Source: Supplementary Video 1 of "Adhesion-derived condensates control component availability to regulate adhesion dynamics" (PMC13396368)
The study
The authors examine tensin 1 (TNS1), an adaptor protein that links integrins to the actin cytoskeleton at focal adhesions. They ask whether it forms cytoplasmic bodies in cells, what these bodies are like, and how they relate to adhesions and cell migration.

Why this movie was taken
It is part of the basic characterisation of GFP-TNS1 bodies, which the paper calls condensates. The cells are live human osteosarcoma cells (U2OS) carrying doxycycline-inducible GFP-TNS1, with no drug treatment described for this movie. Green is GFP-TNS1; the round green spots are the condensates. No other structure is labelled. It is a single panel, a small cropped field from confocal (spinning disk) imaging at 37 °C, one frame every 10 s for about 10 min. The printed clock (min:s) runs from 00:00 to 09:50. Scale bar 5 µm. The coating under the cells and whether frames are single planes or projections are not stated for this movie.

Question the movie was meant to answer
How do individual GFP-TNS1 condensates behave over time in a living cell, in position, number, size and shape, and in relation to one another?

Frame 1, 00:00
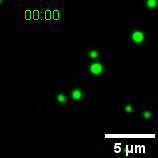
Tensin 1 normally works at focal and fibrillar adhesions, where its C-terminal SH2 and PTB domains dock it near integrin tails and its N-terminal region binds actin, so it couples matrix to cytoskeleton (PMC12383349). In these U2OS cells, induced GFP-TNS1 has also gathered into compact cytoplasmic bodies. Proteins with several binding sites and long disordered stretches can cross-link into a dense phase that coexists with a dilute cytosolic pool; the related tensin 3 needs its disordered region to form such bodies, and forms more at higher expression (PMC12637021).

At the start that separation is already well established. Eight clear bodies, plus two cut off by a field corner and the scale label, are far brighter than the rest of the cell. They are mostly round and roughly 0.6 to 1.2 µm across, as expected if surface tension shapes them, although blur also rounds small objects, and a solid aggregate or a vesicle could look similar. The larger ones have saturated cores, so their internal concentration cannot be compared. TNS1 is also very faintly present in elongated streaks along the cell edge to the left, which are probably adhesions and are almost invisible at a contrast set for the bodies.

Two pairs lie only about 1.5 µm apart, centre to centre, yet remain separate. The movie tests what happens when such neighbours meet: liquid bodies should fuse and relax into one larger sphere, whereas solid ones should stick or stay apart.

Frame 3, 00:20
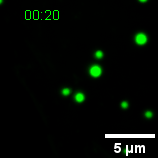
The GFP-TNS1 bodies are mobile but not yet exchanging material by fusion. Over 20 s most shift by about 0.2 to 0.8 µm in differing directions, so drift of the stage or whole cell cannot explain the motion. The body near the upper edge moves about 1 µm and partly leaves the field. This looks like confined jostling: steps this short are probably far below free diffusion in water for objects this size, as expected in crowded cytoplasm laced with cytoskeleton. Active stirring by motors or actomyosin could contribute, and two time steps cannot separate it from thermal motion.

The small body beside the large central one edges closer, to about 1.3 µm centre to centre, then moves away to about 1.7 µm, with a dark gap throughout. The two lowest bodies also separate, from about 1.9 to 2.6 µm. Neighbours therefore move independently rather than being tethered. Sizes and round shapes hold, but without contact, fluidity remains untested.

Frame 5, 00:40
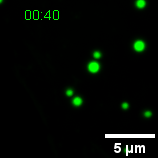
The GFP-TNS1 bodies keep colliding with their surroundings rather than travelling along set routes, and this random motion now brings two pairs close to contact. The large central body does most of the closing on its small neighbour, from about 1.7 to 1.25 µm centre to centre. This is its second approach, so nearness alone does not commit a pair to fusing. The left pair swivels as it closes from about 1.45 to 1.15 µm. In both, a dim gap of only 0.2 to 0.3 µm remains, near the resolution limit, so a thin bridge or a separating layer of cytoskeleton or membrane could go unseen.

The body at the upper edge reverses and re-enters the field, supporting confined jostling. The large right-hand body barely moves for 10 s, then jumps about 0.7 µm, which hints at an active push or release from a local cage, though one step proves neither. With no merger and little change in size, fluidity is still untested.

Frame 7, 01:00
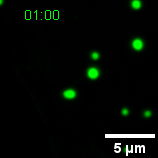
The left pair of GFP-TNS1 bodies has met and appears to be fusing, the first sign here that the dense phase can flow. Separate at 00:40, the two form one lobed mass by 00:50 and, 10 s later, a smooth oval of about 1.3 by 0.95 µm with no waist. Surface tension probably drives this by filling the neck and reducing surface area, while internal viscosity slows the rounding. The oval is about the size expected from pooling both volumes, if its unseen depth matches its short axis.

It is not yet a sphere, so two stuck or overlapping bodies remain possible. Its long axis has also turned since contact, so the pair rotated while merging. Part of the lobed outline could be movement during exposure, since the central bodies also look briefly distorted then.

The central pair instead separates again, to about 1.75 µm, so close approach does not ensure fusion; true contact, or rupture of an intervening layer, is probably needed.

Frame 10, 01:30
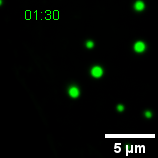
The fused GFP-TNS1 body keeps rounding up, which strengthens the case that the dense phase is liquid-like. Its long-to-short axis ratio falls from about 1.35 at 01:00 to roughly 1.1 at 01:30, mainly because the long axis shortens from about 1.3 to 1.1 µm, and no waist or second lobe returns. Two rigid bodies stuck together would stay elongated, though a pair tilting out of the imaging plane could look shorter. The oval also turns as it relaxes, so the cytoplasm is probably still jostling it. Rounding over tens of seconds suggests a viscous fluid with weak surface tension.

The small central body briefly looks double at 01:20, then appears as one spot of its former size. It was also travelling, ending about 1.3 µm away, so a jump during image capture is likelier than splitting and re-fusing. That move leaves it about 2.9 µm from its large neighbour, so their repeated approaches have ended without fusion for now.

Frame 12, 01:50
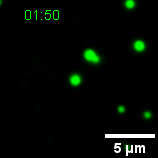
The small central GFP-TNS1 body has now reached its large neighbour and begun to merge with it, a second contact event that overturns my 01:30 reading that their approaches had ended. By 01:40 it has apparently covered about 1.9 µm, a larger step than most so far, and forms a distinct bud on the large body. By 01:50 the joint is broader, with centres about 0.7 µm apart. The pair shifts about 1.7 µm together and swings by roughly 110°, so chance overlap at different depths is unlikely. Still, the bud persists: coalescence is incomplete, and adhesion without mixing remains possible.

The earlier fused body is now nearly circular, about 1.1 µm across, completing the relaxation expected of a liquid drop.

It and the central pair both move the same way while the lower bodies hardly shift, which hints at local cytoplasmic flow or cytoskeletal pushing. Such stirring probably drives encounters, while surface tension merges bodies once they touch.

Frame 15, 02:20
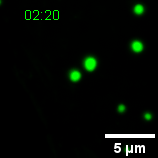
The two central GFP-TNS1 bodies have coalesced, which largely answers my 01:50 doubt that they might only be stuck together. The bud shortens into a taper by 02:00, then disappears into a smooth oval. The length-to-width ratio falls from about 1.4 to 1.15, and the final 1.45 by 1.25 µm outline roughly fits the pooled volumes. Surface tension probably draws the smaller body's material in. Relaxation over about 40 s from contact resembles the first fusion, so slow, viscous flow seems general here, though saturated cores hide internal mixing.

Two mergers have reduced about eight bodies to six, so the dense phase is coarsening into fewer, larger drops. The two dim lower bodies keep their size, with no sign of material draining from small to large bodies.

The two fused bodies approach from about 2.9 to 1.9 µm, still separated by a clear gap. The left one briefly stretches at 02:10, then looks round again, probably a movement artefact.

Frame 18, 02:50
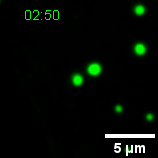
The six remaining GFP-TNS1 bodies go 30 s without a new merger, so coarsening is limited by how often bodies meet. The two fused bodies stay about 1.9 to 2.1 µm apart, with a clear gap of roughly 0.7 µm. They do not keep closing, so the approach seen by 02:20 was probably part of their wandering rather than sustained attraction.

The newer fused body continues to relax. Its length-to-width ratio falls from about 1.15 to 1.1 or less, while its long axis changes direction by 02:30 and its size hardly changes. Surface tension on a drop being rotated or gently deformed would explain this, although differences this small approach the measurement limit. The slight elongation of the left body at 02:50 could likewise be movement or mild deformation.

Both fused bodies and the right-hand one drift the same way by about 0.4 to 0.7 µm, while the two lower bodies move apart. That again favours local cytoplasmic flow or pushing over whole-cell drift.

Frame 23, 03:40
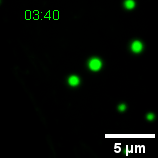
The largest GFP-TNS1 body, made by the second fusion, has now settled into a near-circle about 1.3 µm across. This completes the relaxation seen at 02:50, with about the volume of the earlier oval, and is what surface tension does to a liquid drop. The left fused body is round again too, so its slight elongation was temporary.

The two nearly meet again at 03:20, when their centres are about 1.6 µm apart with a dim gap near 0.4 µm. The left body then moves about 1.1 µm away within 10 s while its large neighbour barely shifts, and they end about 2.7 µm apart. Its earlier steps were as small as 0.2 µm, so this uneven motion suggests release from a local cage or an active push, though thermal motion remains possible.

All six bodies remain, and the small lower ones keep their size, so coarsening still appears to depend on collisions, with no visible ripening over 50 s.

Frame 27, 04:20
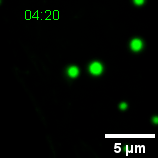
The GFP-TNS1 bodies still coarsen only when they meet, and no pair touches in these 40 s. The two fused bodies stay about 2.9 µm apart until 04:10. The left one then steps about 0.7 µm, swinging around its large neighbour and closing to roughly 2.3 µm, with a wide gap. Both remain round. From 04:00 they and the right-hand and inner lower bodies all look about 3 to 7% broader, which points to a focus change or general growth, not to transfer from small drops to large ones.

Mobility depends on locality more than on size. The upper body appears to jump about 1.9 µm by 03:50, then partly returns, whereas the smaller inner lower body shifts only about 0.2 µm overall. Thermal motion in uniform fluid should favour the smaller body, so uneven caging or active pushing probably contributes. The outer lower body drifts partly out of view, so its clipped outline is not shrinkage.

Very faint TNS1 streaks near the cell edge hold their place as the bodies move. Their elongated shape and fixed position suggest adhesions, probably anchored to the matrix, while the condensates move free of them.

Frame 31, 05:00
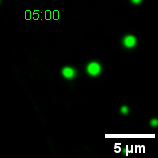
The GFP-TNS1 bodies make another encounter without fusing, consistent with collisions rather than long-range attraction controlling coarsening. The two fused bodies close from about 2.4 to 1.9 µm between 04:30 and 04:40, almost entirely because the large one moves about 0.5 µm. It then largely retraces that step, and they end about 2.6 µm apart. A body that springs back like this is probably caged by cytoskeleton or crowded cytoplasm, although one reversal could be chance.

The right-hand body instead creeps about 0.7 µm, mostly in one direction, while the upper body leaves the field and returns, so local surroundings still seem to set mobility. Sizes hold over this interval, and the left body's slight elongation at 05:00 is probably movement or mild deformation, as before.

Besides the six clear bodies, the small TNS1 spot behind the scale label only jitters by a few tenths of a micrometre. It has been there from the start, so it is not a fragment from a fission.

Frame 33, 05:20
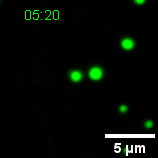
The two fused GFP-TNS1 bodies approach again, probably because local movement of the cytoplasm carries both while the left one also moves relative to its neighbour. Over 20 s the left body advances about 0.9 µm and the large one about 0.5 µm in a partly shared direction, closing steadily from about 2.6 to 2.0 µm. A clear gap of roughly 0.6 µm remains, so this is another approach without contact.

A compact, very faint TNS1 patch just beside the left body shifts about 0.5 µm in a similar direction, while the longer adhesion-like streaks at the cell edge stay put. The patch may be a small, sliding adhesion or TNS1 on cytoskeleton. Its shared motion suggests that cytoskeletal movement could be dragging the bodies, though nothing here shows a link between them. The inner lower body moves only about 0.2 µm, again arguing against whole-field drift.

The left body's elongation at 05:00 has gone, as expected for temporary deformation or movement blur, and sizes hold.

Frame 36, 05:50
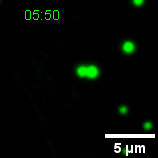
The two earlier fusion products have now met and begun a third merger, so the drops formed by coalescence can themselves coalesce. By 05:30 the left GFP-TNS1 body has moved about 1 µm into contact while its large neighbour shifts only about 0.1 µm. Its own cage release or an active push therefore explains this last step better than the shared carriage I suggested at 05:20.

A thin, dim joint at 05:30 becomes a bright, broader neck by 05:50, while the centres draw together only from about 1.1 to 1.0 µm and the pair moves as one unit. Neck filling before the lobes collapse is what surface tension working against viscosity should produce, although blur exaggerates the bridge and adhesion without full mixing remains possible. The first merger lost its waist within about 10 s of joining, yet this waist persists after 20 s. Larger drops relax more slowly, and stiffening with age could also contribute.

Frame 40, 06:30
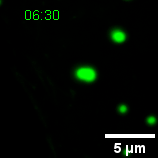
The third GFP-TNS1 merger keeps flowing together, which makes simple sticking less likely. The waist grows shallower and is almost gone by 06:30, and the length-to-width ratio falls from about 1.7 to 1.4. Surface tension is probably collapsing the two lobes, although the pair also swivels by some 30° and partly back, so tilt could affect the apparent length. A minute after contact it is still far from the roughly 1.5 µm sphere its pooled volume predicts. Relaxation time should rise only in proportion to drop size, so size alone seems too small to explain how much longer this waist lasted than the first. Ageing or surrounding cytoskeleton may contribute, though blur hides waists sooner in smaller drops.

The right-hand body, nearly confined until 06:20, then jumps about 1.7 µm within 10 s. The upper body moves the same way, almost leaving view, while the merging pair and inner lower body barely shift. Local flow or pushing explains this shared step better than independent cage escapes.

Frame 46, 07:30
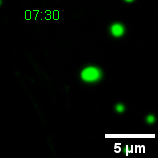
The third merger is still relaxing, which supports fluid GFP-TNS1 but shows that it flows slowly. The shallow waist is gone by 07:00, leaving a smooth oval whose length-to-width ratio falls from about 1.4 to 1.3 by 07:30. If its unseen depth matches its short axis, this oval holds the pooled volume or slightly more. Two minutes after contact it remains less round than the first two products were after about 40 s. Because blur no longer has to hide a waist, this comparison strengthens the case that size alone cannot explain the delay. The dense phase may have stiffened with age, or surrounding cytoskeleton may hold it elongated. Its long axis rocks by up to about 40° between frames, so forces from the cytoplasm probably turn or reshape it.

The upper and right-hand bodies shift the same way at 06:40 and both swing back 10 s later, but by 07:30 their sideways steps are opposed, so any shared pushing is weak or brief. A very faint patch near the merged body moves about 0.6 µm opposite to that body's drift, weakening my 05:20 dragging idea. The other bodies show no new merger or clear size change.

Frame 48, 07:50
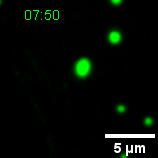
The third fusion product is being turned or reshaped faster than it rounds up. Its length-to-width ratio stays near 1.25 to 1.3, but between 07:40 and 07:50 its long axis swings by roughly a quarter turn as the body moves about 0.8 µm. Ten seconds earlier it moved only about 0.3 µm and hardly turned. A push from cytoskeleton or cytoplasmic flow could rotate a stiffened oval intact. A soft drop could instead be squeezed along a new axis. With 10 s between frames, these are indistinguishable, and persistent elongation alone does not prove ageing.

The upper GFP-TNS1 body jumps back into view, and the right-hand one moves about 0.5 µm per step, while the inner lower body shifts only about 0.15 µm. This again points to local stirring. The right-hand body and fusion product approach from about 5.1 to 4.4 µm, still far from contact, and no new merger occurs.

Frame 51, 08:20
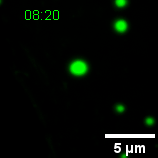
The third GFP-TNS1 fusion product is rounding again, so its slow relaxation has not stopped. Its length-to-width ratio falls from about 1.3 to 1.15, mostly by 08:10, as the long axis shortens. That is close to the roughly 1.5 µm sphere expected from its pooled volume, and favours a viscous fluid over a body set solid in an oval shape. Between 08:00 and 08:10 the long axis again swings by some 65° or more while the body moves about 0.5 µm. Rotation and squeezing remain hard to tell apart, and a tilt out of the imaging plane could exaggerate the rounding.

The right-hand body travels about 1.3 µm, mainly in one direction, carrying it from about 4.4 to 6 µm from the fusion product and ending the approach noted at 07:50. It now nears the upper body, with a clear gap of about 1.2 µm. The inner lower body hardly moves, so the stirring is still local. No bodies merge.

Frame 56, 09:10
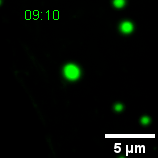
The third fusion product is close to a relaxed sphere, but residual elongation comes and goes instead of falling steadily. Its length-to-width ratio varies between about 1.1 and 1.2, and the long axis points a different way in almost every frame, ending near 1.1 at 09:10. Surface tension probably holds this drop near round while the cytoplasm squeezes it, or turns a slightly oval remnant. The right-hand body stays circular while taking similar-sized steps, so movement blur is unlikely to explain it all, although a soft shoulder at 09:00 may be blur. The product first steps about 0.5 µm and springs back, then creeps away, again suggesting caging. By 09:10 its rim overlaps the small, faint TNS1 patch that it stood clear of at 08:20, but the two could lie at different depths, so contact with an adhesion is not shown.

The upper and right-hand GFP-TNS1 bodies, neighbours at 08:20, do not fuse. The upper one swings about 1.2 µm sideways by 08:40 and later returns, leaving the pair about 2.6 µm apart, centre to centre. The lower bodies shift only slightly and are not shrinking: both look somewhat broader than at 00:00. So there is no visible ripening, although slow growth or a focus change remains possible.

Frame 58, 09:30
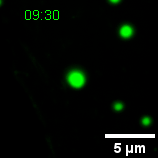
The third GFP-TNS1 fusion product stays near-round while it is carried across the cytoplasm, as expected of a relaxed drop held together by surface tension. Its length-to-width ratio stays near 1.1. It moves about 0.45 µm in each of two steps in a broadly similar direction, closing on the inner lower body from about 5.9 to 5 µm. That could be flow, cytoskeletal pushing or a short run of random steps. A dim fringe trails behind it at 09:20 and 09:30, probably movement during exposure or material out of focus rather than shed protein. On its left flank it still overlaps the faint TNS1 patch, so that part of the rim is not its own.

The upper and right-hand bodies instead move apart, from about 2.4 to 3.5 µm within the last 10 s. The shared pushing I inferred for this pair is therefore intermittent at best, and their earlier matching steps could partly be chance. The lower bodies barely shift. Both they and the right-hand body look slightly larger at 09:30 than 10 s before, a step too sudden and too widely shared for growth, so probably a focus change. The small spot seen earlier behind the scale label, by now clipped by the lower edge, disappears, more likely by leaving view than by dissolving. No bodies merge.

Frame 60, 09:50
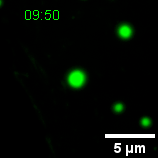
The third GFP-TNS1 fusion product ends as a relaxed drop, nearly circular with a length-to-width ratio of about 1.05. It now moves only about 0.1 µm per step, so the run noted at 09:30 was short-lived. Its dim trailing fringe persists at 09:40 despite this, so out-of-focus light explains that fringe better than movement; a separate faint edge on its left flank is the adhesion-like TNS1 patch it overlaps.

The right-hand body jumps about 1 µm and springs back within 20 s. The upper body shifts partly the same way, then leaves view as its neighbour recoils. That again hints at intermittent shared pushing or an elastic cage, while the lower bodies barely move.

Over ten minutes, local stirring produced chance encounters, and three contacts ended in coalescence, without convincing fission or ripening. This favours viscous, liquid-like condensates, though internal mixing was not measured. The adhesion-like streaks have brightened about threefold since the start, mostly gradually and with a last rise at 09:50, when all the bodies in view also look larger. That final shared rise is probably a focus change. A focus drift or continuing TNS1 supply could explain the slow trend, and the movie does not show exchange of TNS1 between streaks and bodies.

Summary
Tensin 1 normally couples integrins to actin, but in these cells induced GFP-TNS1 also collects in dense cytoplasmic bodies, probably through multivalent binding. Eight clear bodies were present at 00:00, with far fainter, stationary, adhesion-like TNS1 streaks along the cell edge. Local stirring and confined jostling moved the bodies unevenly, with many approaches but few contacts. The left pair joined by 00:50 and was nearly circular by 01:50. The central pair touched by 01:40 and became a smooth oval by 02:20. Those two products met at 05:30; their waist had gone by 07:00, and the resulting drop was nearly circular by 09:50. Four bodies thus became one through three mergers, while the others stayed separate. Surface tension probably drove the rounding against internal viscosity.

Unmerged bodies did not shrink, so no ripening was visible. They slowly broadened instead: the right-hand body from about 1.1 to 1.25 µm, and the small lower bodies by a similar or larger fraction. The final drop measures about 1.65–1.75 µm against roughly 1.55 µm expected from its two parents. The streaks brightened about threefold over the same time. Slow focus drift or growth could explain this.

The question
The movie answers partly: clearly for movement and merging, less so for size and material state. Condensates move individually, often reversing, and sometimes pass close without fusing. Their number falls through coalescence, shown at 00:40–01:50, 01:40–02:20 and 05:30–09:50. Each of the three contacts ended in a rounder single body. No convincing fission occurred here, but another movie of the same paper shows a body dividing, so fusion is not the only outcome. Coalescence supports viscous, liquid-like behaviour. Saturated cores hide mixing, although the paper's bleaching movie shows a bleached body regaining signal over about 100 s, so its protein is exchanged. Shared broadening prevents firm conclusions about growth, and bodies entering and leaving the field limit the count. The large drop overlaps a faint TNS1 patch from 09:10, but contact with an adhesion is not shown. With GFP-TNS1 induced and only one small field shown, the movie cannot establish behaviour at endogenous levels or exchange with adhesions.

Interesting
First, the third merger rounded more slowly: its elongation decays over roughly 90 s, against about 25 s for each of the first two. In model condensates fusion time scales with drop radius (PMC8514506), yet this drop is only about 1.25 to 1.5 times larger than the earlier products. The dense phase may stiffen with age, or cytoskeleton may resist rounding. Confidence in the delay is moderate, in its cause low: there is one late event, and its two parents were more equal in size. Controlled fusions of size-matched young and old condensates, with FRAP, would test ageing; actin depolymerisation would test confinement.

Second, larger bodies are more mobile than the small lower ones: root-mean-square steps are about 0.4 µm per 10 s against 0.2 µm, and the larger ones sometimes jump and spring back. Local caging and active forces could set encounter rates. Steps of different bodies are almost uncorrelated over the whole movie, so shared flow is at most brief and local. Confidence is moderate for uneven mobility, low for mechanism. Faster 3D tracking with inert particles, myosin or microtubule inhibition, and ATP depletion could separate these.

Third, unmerged bodies broaden while the adhesion-like streaks brighten. Short-term fluctuations are shared by bodies and streaks, so focus contributes, but continued TNS1 synthesis and recruitment are possible. Confidence in growth is low. Another movie of this paper shows TNS1 bodies appearing as adhesions disassemble, so exchange between the two pools is worth testing. Unsaturated z-stacks after doxycycline washout, with a paxillin marker, would measure total TNS1 and confirm the streaks.

